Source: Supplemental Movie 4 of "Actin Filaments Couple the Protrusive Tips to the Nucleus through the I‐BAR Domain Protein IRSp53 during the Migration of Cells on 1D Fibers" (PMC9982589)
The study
The authors grow human U251 glioblastoma cells on suspended, fibronectin-coated polystyrene nanofibers that mimic single matrix fibers. They compare wild-type (WT) cells with CRISPR/Cas9 IRSp53 knockout (KO) cells. IRSp53 is an I-BAR domain protein that links the plasma membrane to actin.

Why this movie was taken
It looks closely at the tips of protrusions, where cells can coil (wrap around the fiber axis). Top panel: WT; bottom panel: IRSp53 KO. Transmitted light (phase), no fluorescent marker. The thick vertical fiber is the base fiber (about 2 µm), which carries the cell body; the thin horizontal fiber is the protrusive fiber, along which protrusions extend. The study uses 135 and 500 nm protrusive fibers; which one is shown here is not stated. Coiling was imaged at 63×, 1 s apart; each panel has its own clock (unit not printed, probably seconds), running from 0 to about 44–45. Scale bars 5 µm.

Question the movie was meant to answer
How does the protrusion tip behave around the thin fiber over time, and does this differ between WT and IRSp53 KO cells?

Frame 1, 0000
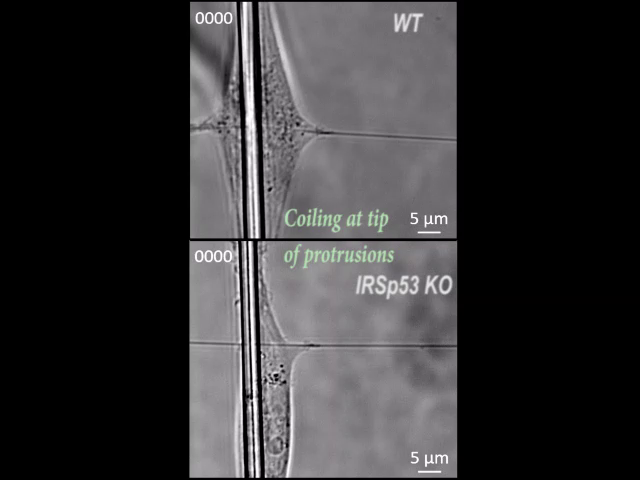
Two human glioblastoma cells, one with IRSp53 and one without, are each holding a thick base fiber while pushing a protrusion onto a thin crossing fiber. In cells generally, actin polymerization drives the leading membrane forward, adhesions to fibronectin hold the ground gained, and contractility pulls the free edges between anchors into inward arcs. On a fiber the membrane must also curve around the axis, so the tip can wrap it, or coil. IRSp53's I-BAR domain senses curved membrane (PMC4634128) and its other domains recruit actin regulators, so losing it could weaken the coupling between membrane shape and actin growth at the tip.

Both protrusions are already established. The WT cell spreads on both sides of the base fiber and tapers along smooth concave edges onto the thin fiber, which suggests a tensed sheet; granules, probably vesicles and other organelles, extend close to its narrow neck. The KO cell shows a clear protrusion on one side only, its granules clustered nearer the cell body. Each protrusion ends in a dense streak on the fiber, about 16 µm from the base fiber in WT and 13 µm in KO, a modest difference for one pair. Membrane already stands slightly off the fiber at both tips, as a short stub at the WT neck and as a faint bump on one side and a small tail on the other in KO. Whether either tip is coiling cannot be judged from one still; movement of material around the fiber would show it.

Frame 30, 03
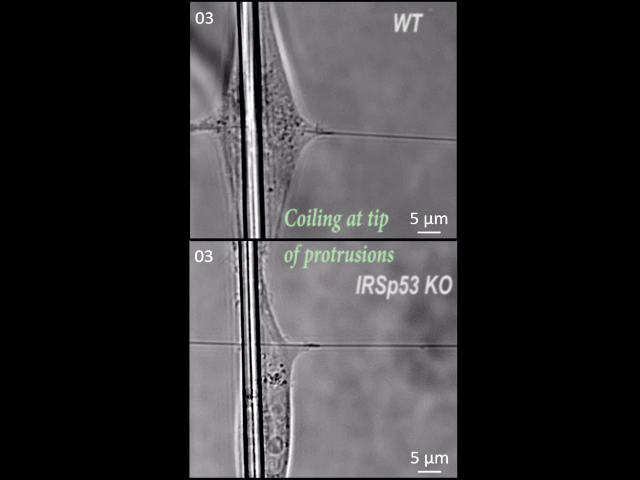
Over about three seconds the WT tip pushes membrane farther off the fiber's line. The short stub that stood at its neck at the start grows crosswise from roughly 1 to 2 µm, and a second, shorter stub becomes distinct just ahead of it on the same side. This fits a small ruffle or fold, probably extended by local actin assembly, that could be starting to swing around the axis. A spur that lengthens on one side does not establish coiling, since a fold that simply rises and collapses would look the same so far.

The KO tip is quieter. Its faint bump on one side of the fiber flattens while the small tail on the cell-body side stays where it was, so this tip too has membrane off the axis but is not extending it. The difference at the tips is suggestive, but too brief to attribute to IRSp53 loss.

The concave edges of each protrusion and its reach along the thin fiber stay put in both cells. Adhesion and tension are therefore probably balanced on this timescale, with activity confined to the tips. Granules shift only slightly, without clear net transport toward either tip.

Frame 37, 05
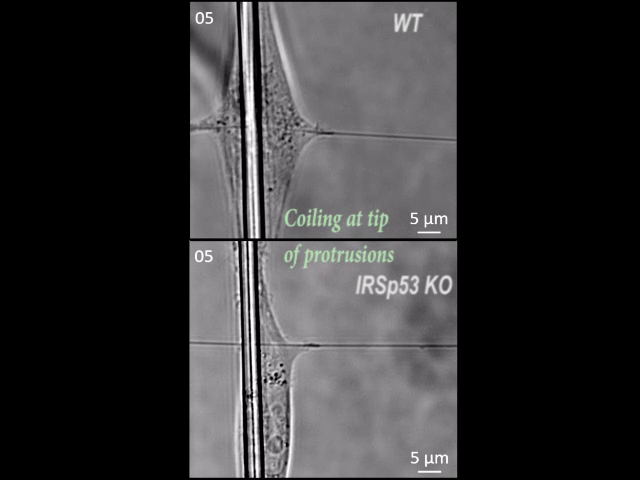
Both tips mostly hold their shape over these two seconds. The WT spur stands crosswise at the neck at about 2 µm, with the shorter stub still ahead of it. It has persisted and grown since the start, so a momentary flicker is unlikely, but it has not swung across the fiber, and coiling remains unproven.

The KO tail still angles off the rear of its dense streak toward the cell-body side, essentially as it did at the start, while the faint bump on the other side has nearly gone. The tail is probably a small fold that is being held rather than extended. Because the cell had it from the beginning, losing IRSp53 does not abolish off-axis membrane here; the contrast so far is that the WT fold lengthened and the KO fold did not, which one pair of cells over five seconds cannot explain.

The concave edges and the reach along the fiber hold steady in both, again confining visible remodeling to the tips. The KO granules stay clustered, with only small rearrangements and no clear transport into the protrusion.

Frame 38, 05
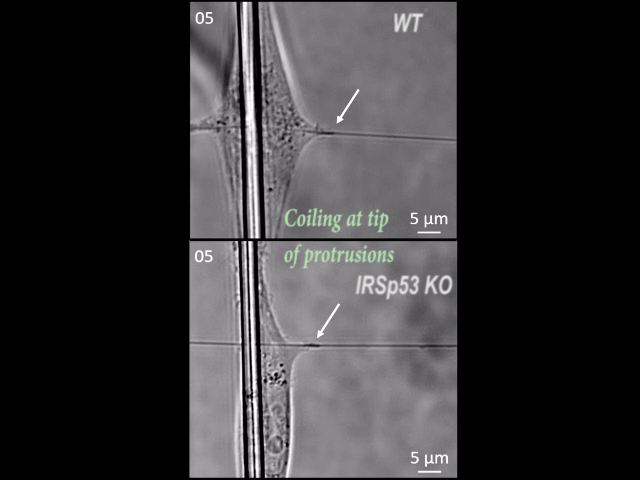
No new time has passed for either cell: this is the same recorded moment shown again, now with arrows added. The identical spur, streaks and granules therefore say nothing about how stable either tip is. The case for persistent folds rests instead on the preceding seconds, through which the WT spur and the KO tail were both visible from the start.

The arrows point at the far end of the dense segment on the thin fiber in both cells, identifying it as the protrusion tip where coiling is to be judged. In phase contrast, this darker stretch probably reflects extra cell material lying along or around the fiber. The WT spur stands just behind it, on the cell-body side, and the KO tail sits similarly at the rear of its streak. Both folds thus arise near the base of the tip, but a still cannot show whether either one circles the fiber.

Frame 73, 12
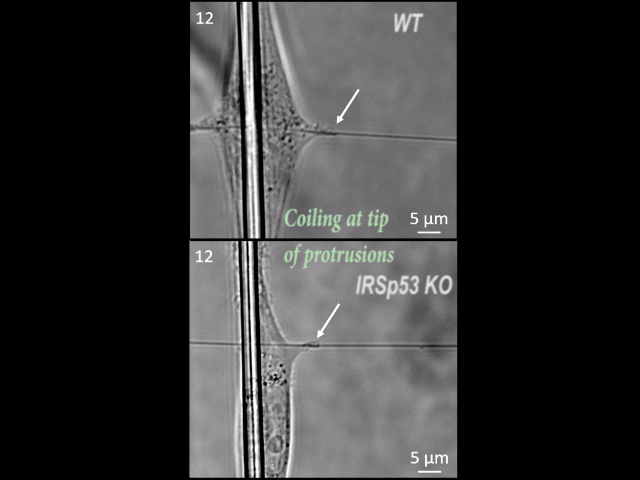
The KO tip is now reshaping clearly, which shows that a cell without IRSp53 can still move membrane around its fiber-bound tip. Over about seven seconds, its compact dense streak loosens: from about clock 09 a thin edge lifts on the side of the fiber opposite the earlier tail, and by 12 it slants away from the fiber near the arrow. With the tail on one side at the rear and this edge on the other side farther forward, the membrane probably crosses the fiber obliquely, as a partial wrap would. Two separate folds could give the same outline, so a full turn is not shown. Actin assembly is the likely driver.

The WT tip changes less. Its spur remains at the neck, while the dark segment ahead looks thinner and perhaps slightly longer, which could mean membrane spreading forward along the fiber. Both protrusions keep their concave edges and reach, so the KO rearrangement happens without whole-protrusion advance. So far, nothing suggests a more active WT tip.

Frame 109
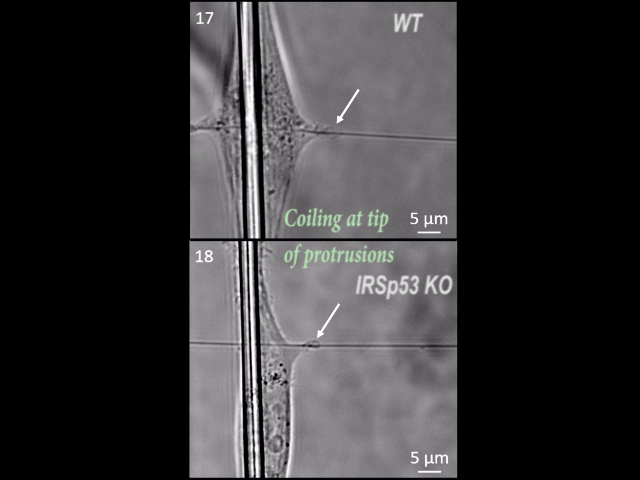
Both tips are now raising thin membrane off the fiber, so shape change at the tip is shared rather than specific to one genotype. In the WT cell, the dense streak thins from about 13 and spreads into membrane on both sides of the fiber: a faint oblique strand on the side of the neck spur and, from about 14, a pale edge on the opposite side that stands about 1 µm off the axis by 17. Material also creeps forward, the far end of the streak lying roughly 1 µm farther along the fiber than at 05. Cell material that lay along the fiber has probably opened into a sheet as actin assembles at its margin. Having both sides at once would fit a sheet draped across the fiber or two separate folds, and phase contrast does not separate them.

In the KO cell, the slanting edge seen at 12 bows outward into a small arch that returns to the fiber near the arrow, with paler material between arch and fiber. This looks like a narrow fin held at both ends, probably filled by local actin assembly. The arch stays on one side, with the old tail unchanged on the other, so the earlier partial-wrap reading gains no support.

The concave edges of both protrusions hold; only the WT streak has lengthened.

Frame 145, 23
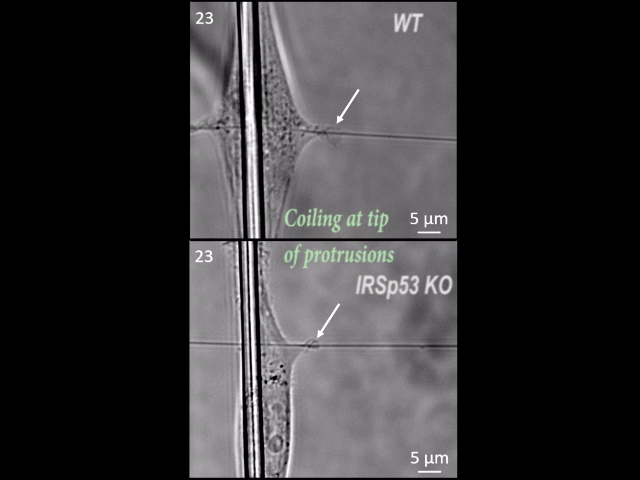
The WT tip is expanding its membrane into a wide fin on one side of the fiber while keeping membrane on the other, its most extensive remodeling so far. The pale edge that stood about 1 µm off the axis at 17 advances at roughly 0.2 to 0.3 µm/s into a triangular fin reaching about 2.5 µm by 23. Over the same seconds the oblique strand on the neck-spur side darkens and extends forward instead of fading, and a dark strand crosses the axis near the rear of the fin. Membrane has therefore not been handed from one side to the other: the tip occupies both, as a sheet partly wrapped around the fiber would, probably with actin assembly at its free edge. Two fins growing independently would look similar, because phase contrast does not show which strands pass in front.

The KO tip keeps its small arch, about 1 µm high, while the dense streak beneath it thins and an oblique strand becomes clearer at the rear, crossing toward the tail on the cell-body side. This revives the partial-wrap reading I had set aside. Both tips may therefore wrap part of the fiber, the WT fin reaching farther out, while the concave edges hold.

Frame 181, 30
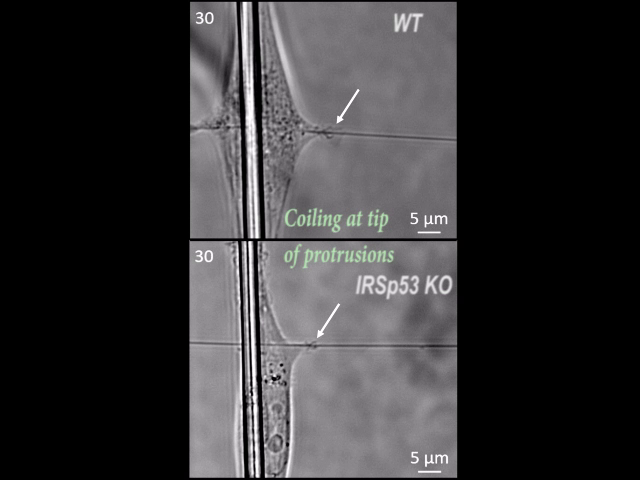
The two tips are now in different phases: the KO membrane is coming back to the fiber while the WT sheet is only just past its peak. The WT fin widens until about 27, reaching some 3 µm from the axis, then begins a slow recession and is paler by 30. The strands on the opposite side remain near their strongest, so membrane still stands on both sides. From about 26 a compact dark hook appears under the fiber at the rear of the fin, and by 30 it curls back toward the axis to outline a small loop. Because it forms while the fin still stands ahead of it, the hook is not simply the collapsed fin; it is probably a separate fold or a rear part of the sheet curling around the fiber.

The KO arch breaks into two oblique strands and lowers from about 26 to 27. By 30 the rear strand appears to run across the axis into a tail that has lengthened on the cell-body side, and the forward strand meets a dark spot just under the fiber. This fits membrane sliding around the fiber, but also collapse of the arch beside a growing tail.

Concave edges hold, and neither tip gains ground along the fiber.

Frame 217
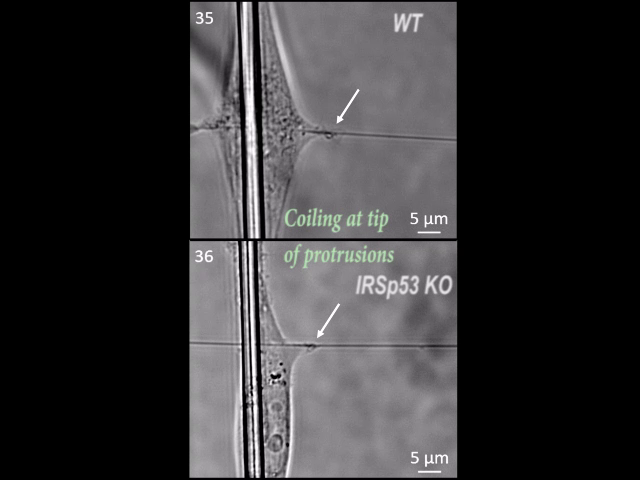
The KO tip has now shifted the balance of its membrane from one side of the fiber to the other, the best evidence so far that a cell without IRSp53 can wrap at least partly. By about 33 the side where the arch stood is clear, while a small loop forms under the fiber on the cell-body side and narrows to a low wedge by 36. The arch's fall as the loop appeared, with oblique strands spanning the axis in between, favors membrane sliding around the fiber. However, a tail had occupied that side from the start, so the arch may have retracted while the tail grew.

The WT tip is now the one retracting. The strands on the neck-spur side fade to nothing between about 31 and 35, and the wide fin draws back more slowly, leaving only a faint triangle ahead of the hook. The hook meanwhile closes into a compact dark loop under the fiber, and the dense segment behind it darkens again. Membrane has probably been gathered from a thin sheet into thicker folds close to the axis, although fading could also mean the sheet tilted.

Neither tip gains ground along the fiber, and the concave edges hold. The clearest contrast remains the wider WT excursion.

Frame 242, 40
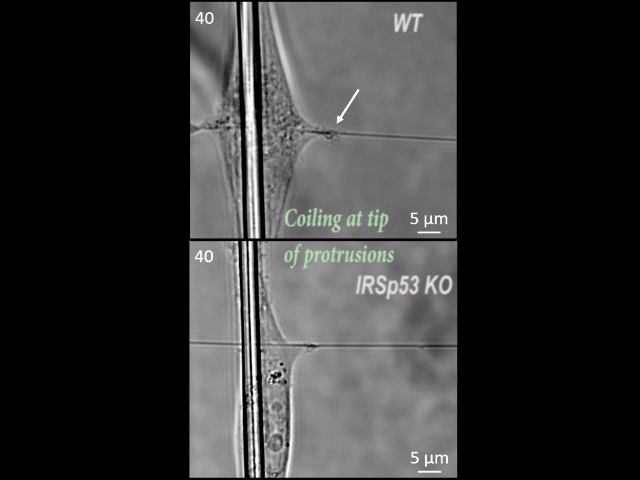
The WT tip is remodeling again while the KO tip stays nearly quiet, so the two cells now appear to be in different phases of activity. The WT loop under the fiber still stands at 40, but ahead of it the last pale remnant of the fin condenses from about 37 into a short oblique strand on the same side, and a dark thickening forms on the fiber just behind the arrow. Together they make a broader, uneven cluster. The thin sheet has probably been drawn in and folded into these strands, perhaps with new actin assembly at the thickening; no new wide fin has formed.

The KO membrane keeps its low wedge on the cell-body side, with slight fading of the loop inside it, while the dense streak on the fiber gathers again and shifts slightly forward. The membrane has not continued around the fiber, so the earlier side change supports at most a partial wrap, not sustained rotation.

Both protrusions keep their concave edges. Four or five seconds of quiet is too short to blame on IRSp53 loss.

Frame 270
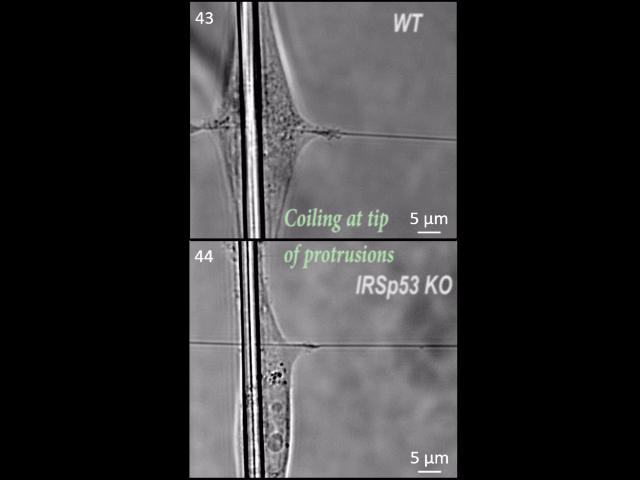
The WT tip keeps remodeling but does not launch a second wide sweep. From 40 to 43 its loop opens, and loop and forward strand become a tangle of short strands under the fiber, with smaller bumps on the opposite side and a dark bead on the fiber just ahead. Membrane is probably being pushed out and refolded around the fiber by local actin assembly, though overlapping folds that do not encircle it would look similar.

The KO tip settles further. Its low wedge on the cell-body side flattens, leaving a faint fold beneath a dense streak that has thickened and extended forward again to about where it ended at the start. Its partial wrap thus ends in retraction or close folding rather than continued rotation.

The concave edges still hold in both cells, so neither protrusion as a whole has advanced. At the very tip, however, WT material now ends roughly 2 µm farther along the fiber than at the start, whereas the KO streak shows no net gain. Both cells moved membrane around the fiber to some degree, the WT farther out. That fits IRSp53 promoting wide coils and tip advance without being essential for tip remodeling, but one cell of each type cannot establish it.

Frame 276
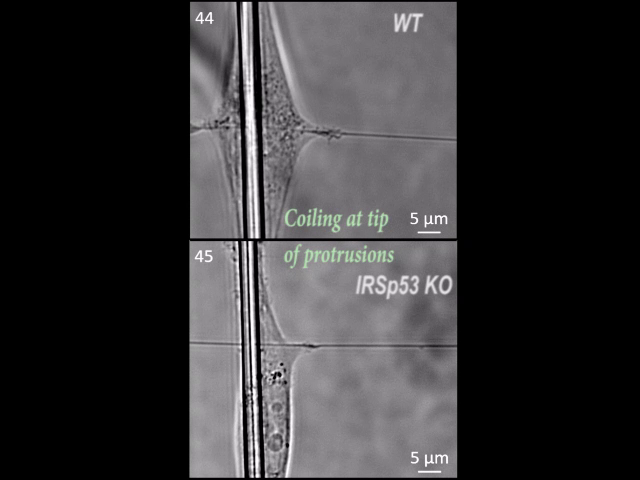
The WT tip is still active in this last second: one of its strands under the fiber extends a short way farther outward, standing roughly 2 µm from the axis. The rest of the tangle stays folded close to the fiber, with no new wide fin. One second cannot show whether this strand is the start of another excursion.

The KO tip barely changes. It remains a dense streak on the fiber with a faint fold still beneath it, so its wedge has flattened rather than disappeared, and the partial wrap may not have fully retracted.

The movie therefore ends with both protrusions anchored along unchanged concave edges and most of their membrane drawn in, the WT tip material lying somewhat farther along the fiber than at the start. The wider WT excursion, greatest around 27, remains the main difference, consistent with IRSp53 helping membrane spread farther as it wraps, but this pair of cells alone cannot separate that from cell-to-cell variation.

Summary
Each glioblastoma cell anchors on the base fiber and holds a tapered protrusion on the thin fiber, while its tip raises and folds membrane. Steady concave edges suggest balanced adhesion and tension, and actin assembly probably drives the tip. At 0 both protrusions are established, the WT tip about 16 µm and the KO tip about 13 µm from the base fiber, and each already has a small fold off the axis. The WT spur grows to about 2 µm by 05. The KO membrane loosens from about 09, forms an arch about 1 µm high by 18 to 23, lowers from 26, and lies mainly on the other side of the fiber by 34 to 36, where a tail had been since the start. This suggests a partial wrap, and it flattens by 45. From about 14 the WT streak opens into membrane on both sides of the fiber at once. The fin on one side reaches about 2.5 µm at 23 and 3 µm at 27, then recedes to a trace by 35 while the strands opposite it fade. A separate hook closes into a loop under the fiber and opens into a tangle by 44. WT tip material ends about 2 µm farther along the fiber than at the start; the KO tip shows no net gain.

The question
The movie answers this partly. Both tips remodel around the thin fiber over seconds. The KO membrane shifts its balance from one side to the other between about 23 and 36, while the WT membrane stands on both sides together from about 14 to 31, so partial wrapping probably persists without IRSp53. The difference is mainly in extent: the WT fin reaches two to three times as far from the fiber as the KO arch, the final WT tangle is larger than the KO streak, and only the WT tip gains ground. This fits IRSp53 promoting wider coils. However, phase contrast does not show which strands pass in front, and one cell per genotype cannot establish cause. No full turn is demonstrated; in C2C12 cells on 200 nm fibers, a nearly complete turn took about 350 s (PMC10497540), so 45 s may be too short to see one.

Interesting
1. Each tip's main excursion rises and folds back over roughly 20 to 25 seconds, the WT fin growing at about 0.2 µm/s and receding more slowly. This could reflect alternating actin assembly and retraction. I am fairly sure of the rise and return, but each is seen once, so no rhythm is shown. Longer recordings with an actin reporter and Arp2/3 or myosin inhibition would test it.

2. WT tip material creeps forward along the fiber by about 1 µm between 05 and 17, before the fin is at its widest, and by about 2 µm overall, without an obvious change in the concave edges. Axial advance may therefore accompany or precede the wide fin rather than follow it. My confidence is moderate for the movement and low for its meaning, because folded material may simply have shifted. Tracking tip position, coil width and a paxillin reporter in many cells would test the link.

3. The KO cell contains two round bodies, about 3 and 4 µm across, beyond its granule cluster; the one nearer the granules gains contrast after about 25. They could be nucleoli or vacuoles, and the change could be a shift in depth. I am sure they are present but not what they are. DNA staining and fluorescent dextran uptake would distinguish these, and counts in WT cells would show whether they relate to IRSp53 loss.

